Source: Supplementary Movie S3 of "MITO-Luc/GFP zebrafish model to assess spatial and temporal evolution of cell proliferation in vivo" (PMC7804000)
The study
The authors made transgenic zebrafish in which a mouse cyclin B2 promoter fragment, driven by the transcription factor NF-Y, controls luciferase and GFP. They test whether the two reporters can be used to follow cell proliferation in living fish.

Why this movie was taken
It applies the GFP reporter to tissue injury. The distal part of the caudal fin of a 3 days post fertilization MITO-Luc/GFP1 embryo (the line with multiple transgene copies) was cut off; the live embryo was then anaesthetised, embedded in low-melting agarose and filmed by confocal microscopy. Single panel, green is GFP. GFP protein is long-lived (half-life about 26 h), so signal can persist in cells that have stopped dividing. Stills from this movie are described as merges of nine z-layers. One image every 15 min for about 14 h; the printed clock is in seconds and reads 9900 s in the first usable frame and 51300 s in the last. No scale bar; no structures are labelled in the frames.

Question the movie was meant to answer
What happens to the GFP signal and to the shape of the fin over the hours after the cut?

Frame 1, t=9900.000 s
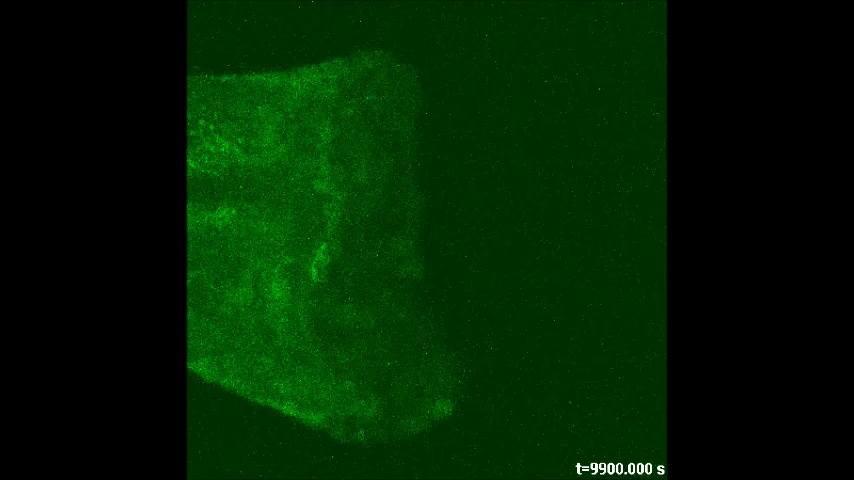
This is the tail stump of a living zebrafish larva, cut through the distal caudal fin at 3 days. At this age the fin is a thin fold, two epidermal sheets around a sparsely populated core of mesenchyme and collagenous actinotrichia, joined to a trunk containing notochord, muscle and spinal cord. In 2-day fin folds, epidermis seals the wound within about an hour and divisions rise across the fold by 11 to 16 h (PMC3527495). NF-Y drives the cyclin B2 promoter in cycling cells, so GFP marks cells that are dividing or did so recently; its 26 h half-life means much of today's signal may predate the cut.

Clock zero is probably the start of filming, so at 9900 s the cut is probably at least 2.75 h old and already sealed. The stump has a blunt, nearly straight end with one corner projecting further. GFP is weak, stronger in the thicker trunk and fading toward the cut, partly because thin tissue holds fewer cells, and no GFP-rich rim lines the margin. In the trunk, a GFP-poor lengthwise band lies between two GFP-bearing stripes, probably the vacuolated, largely non-dividing notochord between other axial tissues. Across its end, a faint band runs roughly parallel to the cut and contains a brighter elongated patch; one small patch marks the projecting corner.

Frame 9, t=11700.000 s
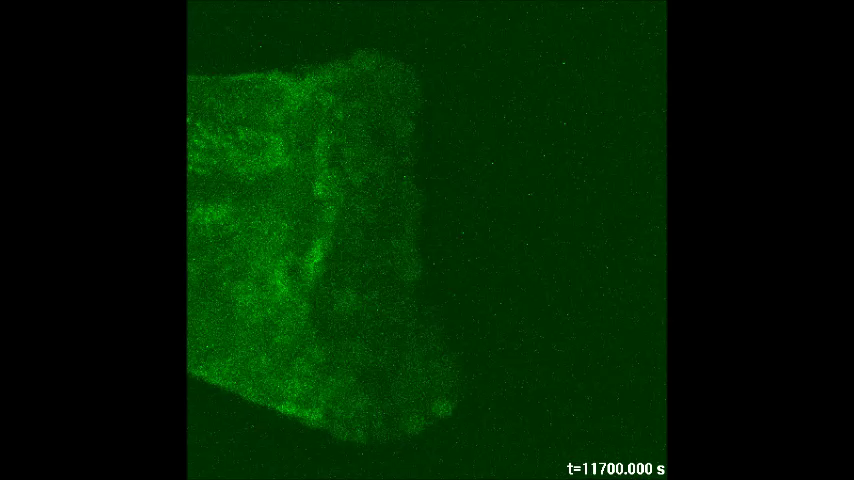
The stump has not begun to extend: over these 30 minutes its cut end stays blunt and its projecting corner stays put, so any remaining wound repair is too subtle to alter the outline. The GFP-bearing trunk tissue, however, begins to draw back from the fold along the stump's two outer edges, while the middle of its boundary holds. Tissue there may be contracting toward the body, although a tilt through the imaged layers could look similar.

Along the boundary, tissue stands out as a more continuous GFP-bearing band running roughly parallel to the cut, and its elongated patch persists while broadening slightly. Cells there may be accumulating reporter, but trunk tissue farther from the wound also becomes more distinct, with a sharper end to one block, so a focus shift could explain much of this, especially since new GFP must be transcribed, translated and matured before it shines. A few faint, rounded patches lie in the thin fold and near the cut, possibly epidermal or mesenchymal cells, but no GFP-rich wound rim has formed. A proliferative response at the wound is not yet demonstrated.

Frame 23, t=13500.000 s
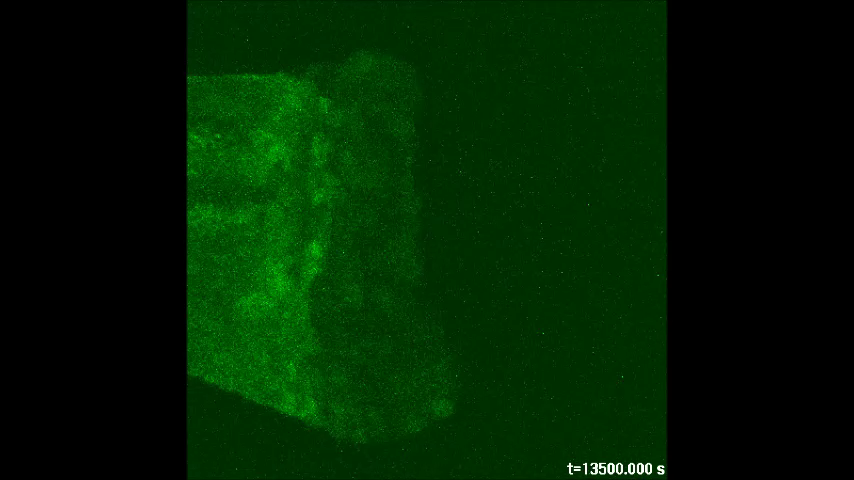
The GFP-bearing trunk tissue is withdrawing from the fold along both outer edges of the stump, while the cut end stays blunt and the projecting corner keeps its small GFP patch. Over these 30 minutes its limit near each edge draws back by roughly a twentieth of the trunk's depth or more, whereas the middle of the boundary hardly moves, so the fold looks slightly dimmer and the trunk–fin boundary sharper. This probably reflects contraction or loss of a GFP-bearing layer from the flanks; outgrowth has not begun.

The band along the boundary now resolves into a row of separate patches, possibly clusters of reporter-bearing cells at the trunk tip, though individual cells cannot be made out. In the trunk, the formerly crisp block loses its sharp end while a neighbouring stripe reaches closer to the band. Such opposite changes in adjacent tissue fit a gradual tilt or settling through the imaged layers better than uniform promoter activation, so tilt may contribute to the flank withdrawal too. The cut margin still has no GFP-rich rim, and wound-directed proliferation remains unshown.

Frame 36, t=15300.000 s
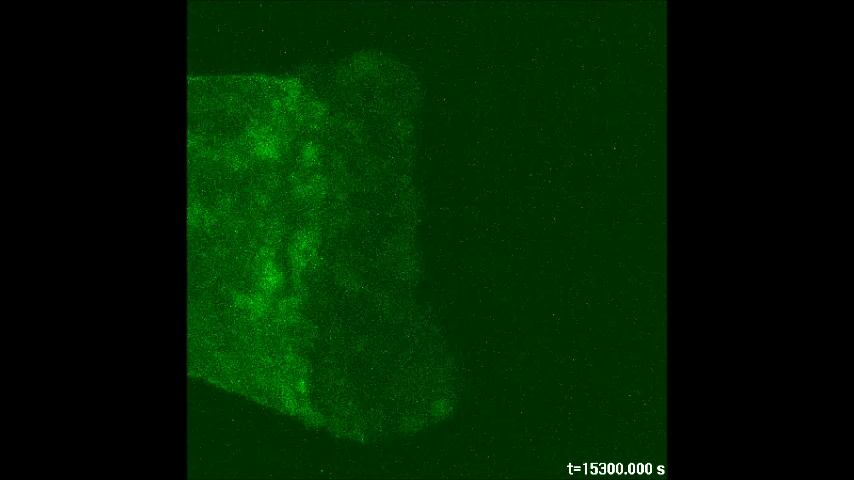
The flanks of the trunk tip keep drawing away from the wound while the fin fold and the middle of the trunk–fin boundary stay put. The row of GFP-bearing patches along the boundary, and the patches just inside the trunk, also move toward the body over the half hour, whereas the cut edge and the GFP patch at the projecting corner hold still. The fold between trunk and wound therefore looks wider near its edges, but because its outer limit has not advanced, this is not outgrowth. Contraction of stump tissue is probable; settling, tilting or relaxing of the thicker trunk within the agarose is also possible.

Deeper in the trunk, the lengthwise GFP stripes break into rounder patches and the elongated boundary patch broadens. Different cell layers coming into the imaged depth would explain this, although local reporter build-up cannot be excluded. GFP in the fold remains low and patchy, with no clear rim at the cut, so the cells nearest the injury show no clear proliferative reporter response yet.

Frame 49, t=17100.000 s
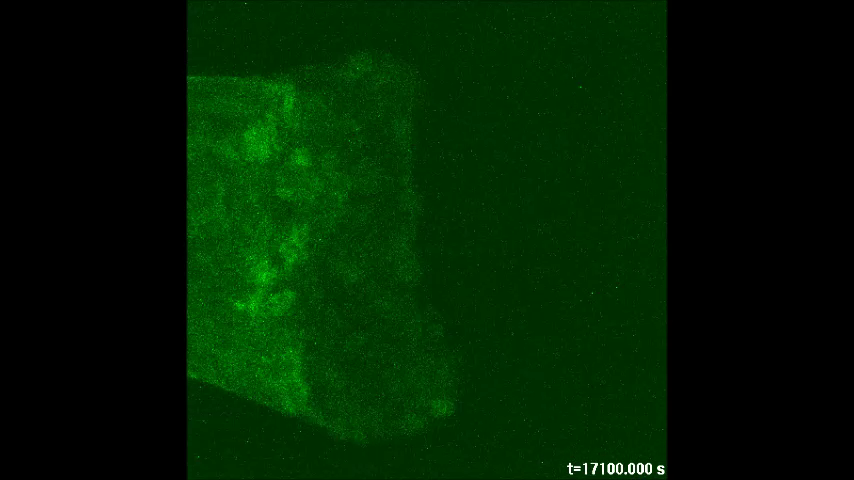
Tissue in the upper and middle trunk tip keeps moving toward the body, and the stump still shows no outgrowth. Over these 30 minutes the GFP-bearing patches along the trunk–fin boundary shift steadily bodyward, while the cut edge, the projecting corner and now the opposite, lower corner of the trunk hold still. The boundary's midpoint also keeps its place. The patches deeper in the trunk move mostly in the first 15 minutes and then slow, so the elongated boundary patch ends up closer to its inner neighbour. Unequal movement argues against simple sliding of the whole tail. The trunk tip may be compacting or contracting, although tilting through the imaged layers could also produce it.

Mean stump GFP has fallen by about 15% since the first frame, whereas a protein with a 26 h half-life would lose only about 5% in those two hours. Focus, bleaching or tissue leaving the imaged layers is therefore likelier than cells leaving the cycle. Faint GFP just beyond the middle of the boundary looks a little more extensive, but too diffuse to assign to cells. The cut margin still lacks a clear GFP-rich rim, so a proliferative response there remains unshown.

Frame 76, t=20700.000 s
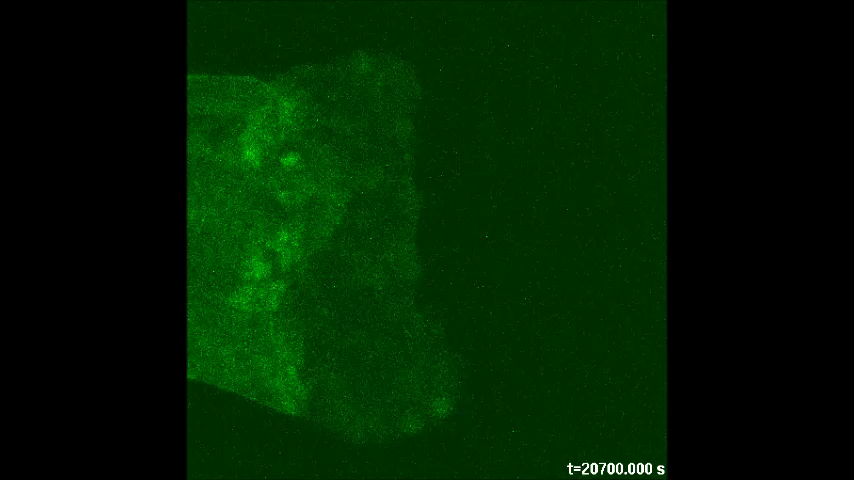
The trunk tip is changing shape rather than growing into the fold. Over this hour the GFP-bearing patches in its upper and middle parts keep creeping toward the body and the upper trunk corner becomes rounded, while the opposite corner stays nearly fixed and the flanks almost stop withdrawing. The faint GFP beyond the middle of the boundary, too diffuse to assign before, gradually gains a clear convex edge against the darker fold, in line with the end of the GFP-poor lengthwise band. That edge barely advances, so this is probably existing trunk-tip tissue, perhaps around the notochord end, becoming better defined, not blastema outgrowth.

One patch narrows into a compact spot as its inner neighbour lengthens. Cells may be rearranging or contracting, but tissue tilting through the imaged layers would look similar. The cut end still holds its position. Faint GFP becomes just discernible as a thin line along the middle of the cut margin and as a patch in the fold behind it. Edge-on or thicker epidermis would produce both, so a local proliferative response remains undetected.

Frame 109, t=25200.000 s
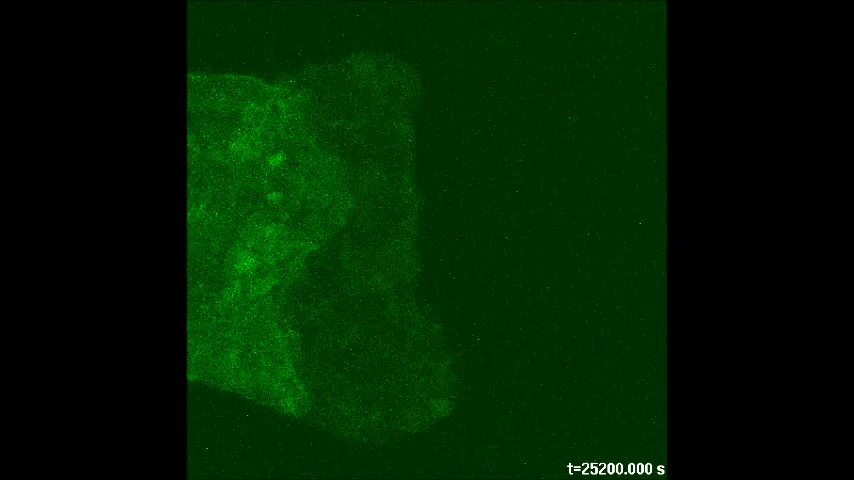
The trunk tip is filling out into a rounded, GFP-bearing lobe, while the wound margin stays put. Over these 75 minutes the lobe's GFP becomes more even and its convex edge clearer. That edge barely advances, while the notch on its lower flank deepens slightly and two compact patches behind it keep creeping toward the body. Tissue inside the stump is therefore still moving bodyward beneath or behind an outline that does not follow it.

The larger boundary patches soften and blend into their surroundings, most clearly in the last half hour. A 26 h half-life predicts only about 3% GFP loss over this interval without new synthesis, so their fading is unlikely to mean cells left the cycle. Probably a different tissue layer is entering the imaged depth as the tail tilts or swells. Mesenchymal or epidermal cells in the lobe could also be accumulating reporter, but this is unresolved. The cut edge does not advance. Along its middle it keeps only a thin, faint line, roughly a fifth brighter than the fold just inside, which may be epidermis seen edge-on, so regenerative outgrowth is still not evident.

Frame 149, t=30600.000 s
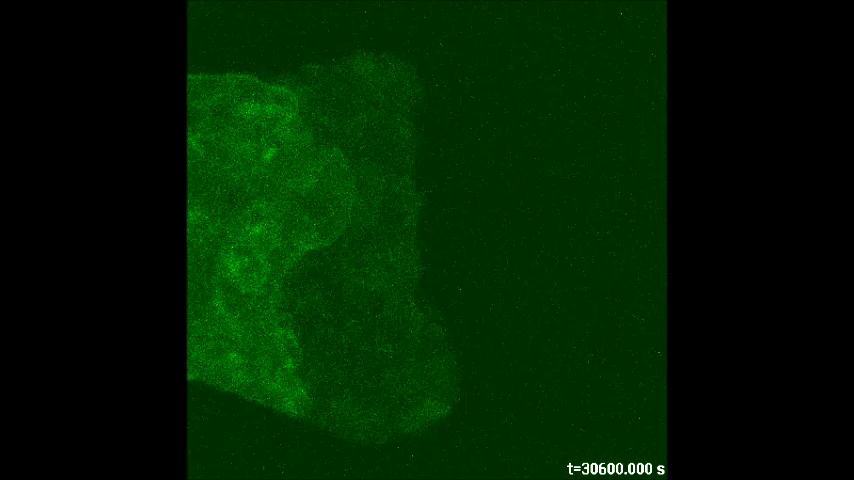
The trunk tip is being sculpted into a knob from both sides: the lobe advances into the fold while the notch below it draws back toward the body. Over these 90 minutes the lobe's tip crosses about an eighth of the fold between it and the cut, mostly in the second half, and its upper shoulder fills out further. The lower notch deepens mainly in the first half, and a shallower notch appears between the lobe and the rounded upper trunk corner by the end. Meanwhile GFP patches inside the trunk continue toward the body. Opposite movement of surface and interior fits pressure or swelling within a contracting stump better than a tail sliding as one piece. A tissue layer with a different outline entering the imaged depth could still contribute.

Behind the lobe, one compact GFP patch persists and turns slightly, while its neighbour fades into its surroundings. GFP decay alone would remove only about 4%, so those cells probably moved out of focus or spread out. The larger boundary patch opens toward a ring-like arrangement, perhaps around a GFP-poor structure. The cut edge stays fixed without a strong GFP rim, so proliferation at the wound remains undetected.

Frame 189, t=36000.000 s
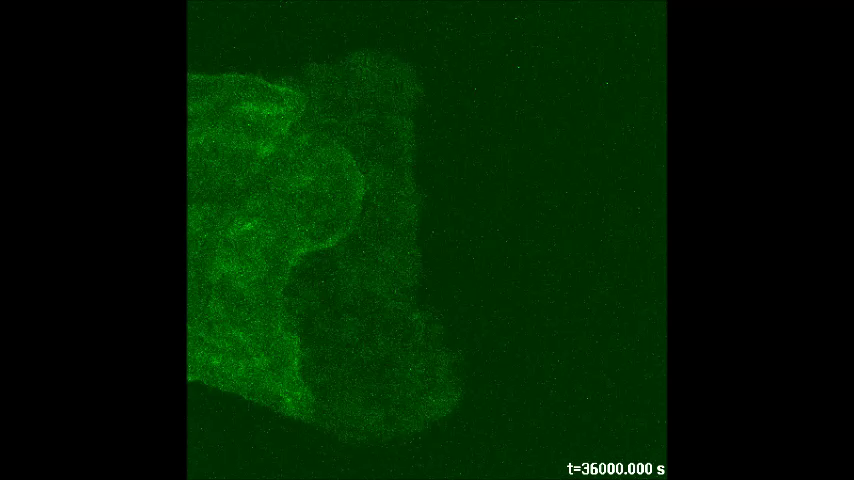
The trunk-tip lobe keeps rounding up and pushing into the fold, crossing about a sixth of the remaining gap, mostly in the first 45 minutes, before almost stopping. The notch below it no longer deepens, so the lobe now enlarges without flank recession. The upper trunk corner sharpens into a separate wedge, defining the cleft between it and the lobe.

A thin GFP-bearing rim strengthens first along the lobe's lower flank, then around its tip, while the interior stays more diffuse. This is probably a cell layer covering the lobe and seen edge-on, perhaps epithelium or a sheath around the notochord end; added optical path could brighten it without new reporter synthesis. As the lobe advances, the thin fold between its tip and the cut brightens by about a quarter, whereas the fold farther to the side and the pocket beside the lobe do not. Cells may be crowding or accumulating there, or that tissue may be thickening. Divisions cannot be resolved.

The ring-like boundary patch breaks up as its tissue drifts bodyward, so it was not a lasting structure. The cut edge stays put, a thin line starts to show along its upper part, and the corner GFP patch spreads out rather than disappearing, leaving outgrowth and a proliferative response there unshown.

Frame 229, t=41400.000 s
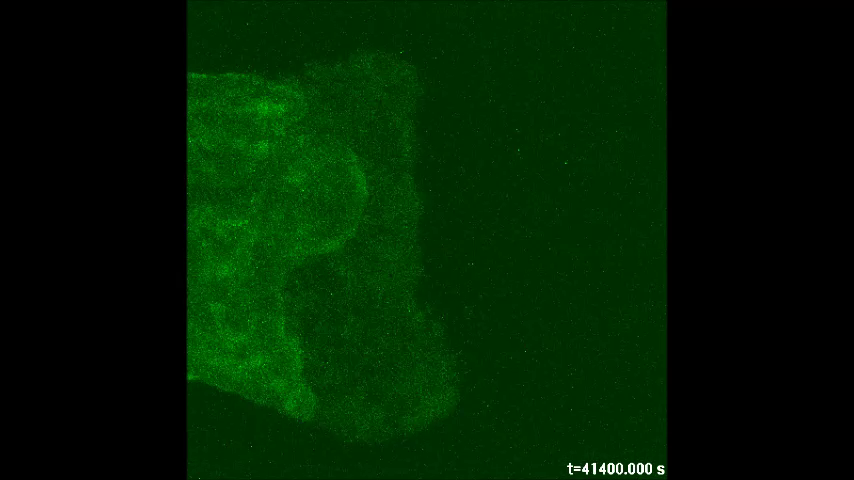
The trunk-tip lobe has nearly stopped advancing: over 90 minutes its tip gains only a sliver of the fold and the notch below it keeps its depth, though its lower flank fills out. The lobe's GFP-bearing rim brightens slightly at the tip without clearly widening, while its inner end beside the notch blurs, mostly in the last half hour. A covering layer turning through the imaged depth could do both, and accumulating reporter could also brighten the tip.

Behind the lobe, GFP-poor lengthwise bands become clearer in the trunk, one of them leading straight into the lobe, as expected if the lobe caps the notochord. The upper corner loses its sharp wedge outline late on, so that wedge was not a lasting outgrowth. These shifts probably bring deeper axial tissue, such as muscle or notochord, into the imaged depth. The opposite trunk corner gradually rounds into a small knob, perhaps by local swelling or contraction.

The fold between lobe and cut keeps its slightly raised GFP, but the cut edge does not advance and carries only a faint line along its upper part. Late changes still centre on the trunk tip, without evidence of wound-edge proliferation.

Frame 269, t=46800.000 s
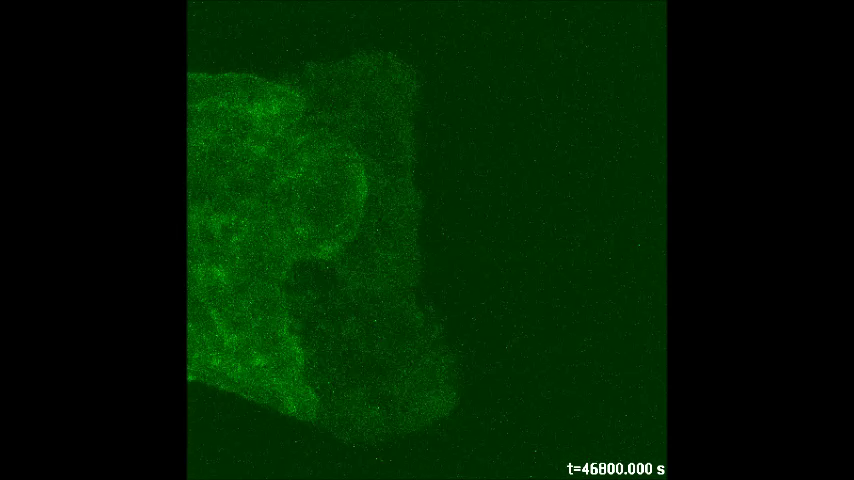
The trunk-tip lobe has stopped advancing toward the cut and now reads as a shell around a GFP-poorer core. Its tip holds position for 90 minutes, while the core dims by about a sixth and the compact GFP patches inside and behind it fade, mostly in the first 45 minutes; the rim at the tip brightens by nearly a tenth. GFP decay would remove only about 4%, so the core probably loses overlying tissue from the imaged layers. The core continues the GFP-poor band of the trunk, so vacuolated notochord within a cellular sheath is a reasonable guess, but nothing here labels it.

On the lobe's lower flank, the rim gathers early into a short, thicker patch that persists beside the notch, which becomes a rounder pocket as the flank bulges over it. Cells may be bunching or the layer folding there; local reporter build-up is also possible. The opposite trunk corner keeps its small knob, so that change is lasting rather than a brief distortion.

The cut edge remains fixed and carries only a faint line along its upper part, so neither outgrowth nor a clear proliferative response at the wound is visible.

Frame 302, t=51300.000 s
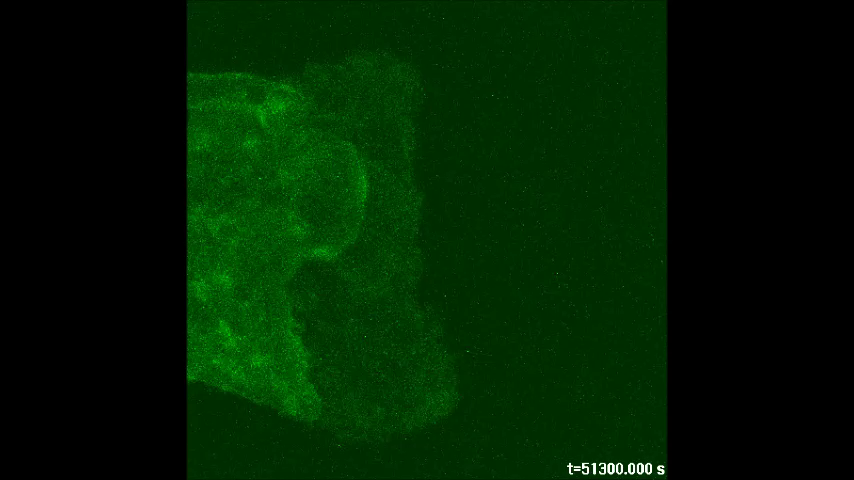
The trunk-tip lobe has settled into a stable dome: its tip holds position for these 75 minutes. Its GFP-bearing rim brightens by about a tenth at the tip without clearly narrowing, while the core stays GFP-poor. A layer turning edge-on should narrow as it brightens, so some reporter build-up, or more cells packed into the rim, remains possible. The thicker patch beside the notch flattens into a streak along the lower flank, as expected if bunched cells spread or a fold straightened.

In the upper trunk, GFP gathers into a compact cluster beside a GFP-poor spot, with a short streak sharpening at the end; cells or tissue layers may still be shifting there, but their identity is unclear.

The thin line along the upper cut margin persists, too weak and local to count as a proliferative rim. Over the whole recording, the stump's interior reshapes, but the fold does not visibly grow out. Mean stump GFP has stayed level for about 8.5 h, although decay alone would remove about a fifth, so cells are probably still making reporter; without an uncut control this cannot be tied to the injury.

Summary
In MITO-Luc/GFP1 larvae, NF-Y drives the cyclin B2 promoter in cycling cells, and long-lived GFP then marks recent as well as current proliferation. Filming is well under way at 9900 s, and 2-day fin folds seal in about an hour (PMC3527495), so this wound is probably closed already. The stump then has a GFP-bearing trunk, a thin GFP-poor fold and a blunt cut margin. Until about 18000 s the GFP-bearing tissue withdraws from the fold along both outer edges, losing roughly a quarter of its area, and GFP patches inside the trunk begin a bodyward drift that slows late but covers nearly a third of the trunk's depth overall.

From about 20700 s a rounded lobe stands out at the middle of the boundary, in line with a GFP-poor lengthwise band of the trunk. Between about 27000 and 34000 s it pushes into the fold, and by the end the gap between its tip and the cut is nearly a third narrower. A GFP-bearing rim outlines it by 36000 s and keeps brightening as its core dims. The cut margin never moves. Contraction of the stump with pressure or swelling at the axis probably shapes the lobe, with tilt through the imaged layers contributing; local growth is not excluded.

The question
The movie answers partly. Shape is the clearer half: the outer fin outline is nearly identical at 9900, 25200 and 51300 s, so the fold does not visibly regrow, while the trunk tip inside becomes a lobe flanked by notches. Mean stump GFP falls by about 17% by 20700 s, more than the roughly 8% that decay predicts, then stays level for 8.5 h, when decay alone would remove about a fifth. Continued reporter synthesis probably offsets the loss, though focus could also contribute. Locally, GFP moves from boundary patches (15300 s) to the lobe's rim (36000 and 51300 s), the fold between lobe and cut brightens by about a quarter around 33000 s, and a faint line marks part of the cut margin. No strong, continuous rim forms. Whether any of this reports wound-induced proliferation is unanswered: divisions are unresolved, and no uncut control is shown. In 2-day fins, divisions rise throughout the fold by 11 to 16 h rather than at its edge (PMC3527495), so the missing rim is weak evidence against proliferation.

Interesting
First, the lobe may be the notochord end bulging after injury. Its GFP-poorer core and its alignment with the GFP-poor trunk band fit vacuolated cells inside a sheath. When tail cuts reach the notochord, body-axis contraction probably squeezes its cells out as a bead, but within minutes (PMC6167316); this lobe takes hours and the stated cut is distal fin. Confidence is moderate that it is axial tissue, low that it is such a bead. A notochord or sheath reporter with transmitted light would test it.

Second, the lobe's rim may be a covering cell layer seen edge-on, or cells newly making reporter. Its early sharpening favours the layer; later brightening without narrowing keeps synthesis open. Full z-stacks with a membrane marker, plus EdU or a short-lived reporter, would separate these.

Third, the fold brightens just ahead of the lobe. In 2-day fins, mesenchymal cells gather beyond the notochord in a blastema-like zone, yet remain in G0–G1 (PMC3527495), so crowding of cells with old GFP is as plausible as division. A mesenchymal marker with a cell-cycle reporter would distinguish them; confidence is low.

Fourth, the outer fold stays fixed while tissue inside moves, so the two may be mechanically uncoupled. The fold may be held by agarose, or be poorly viable or residual epidermis from which living tissue withdrew. Confidence in the differing movement is high, in any cause low. A viability dye, an epidermal marker and imaging after release from agarose would help.

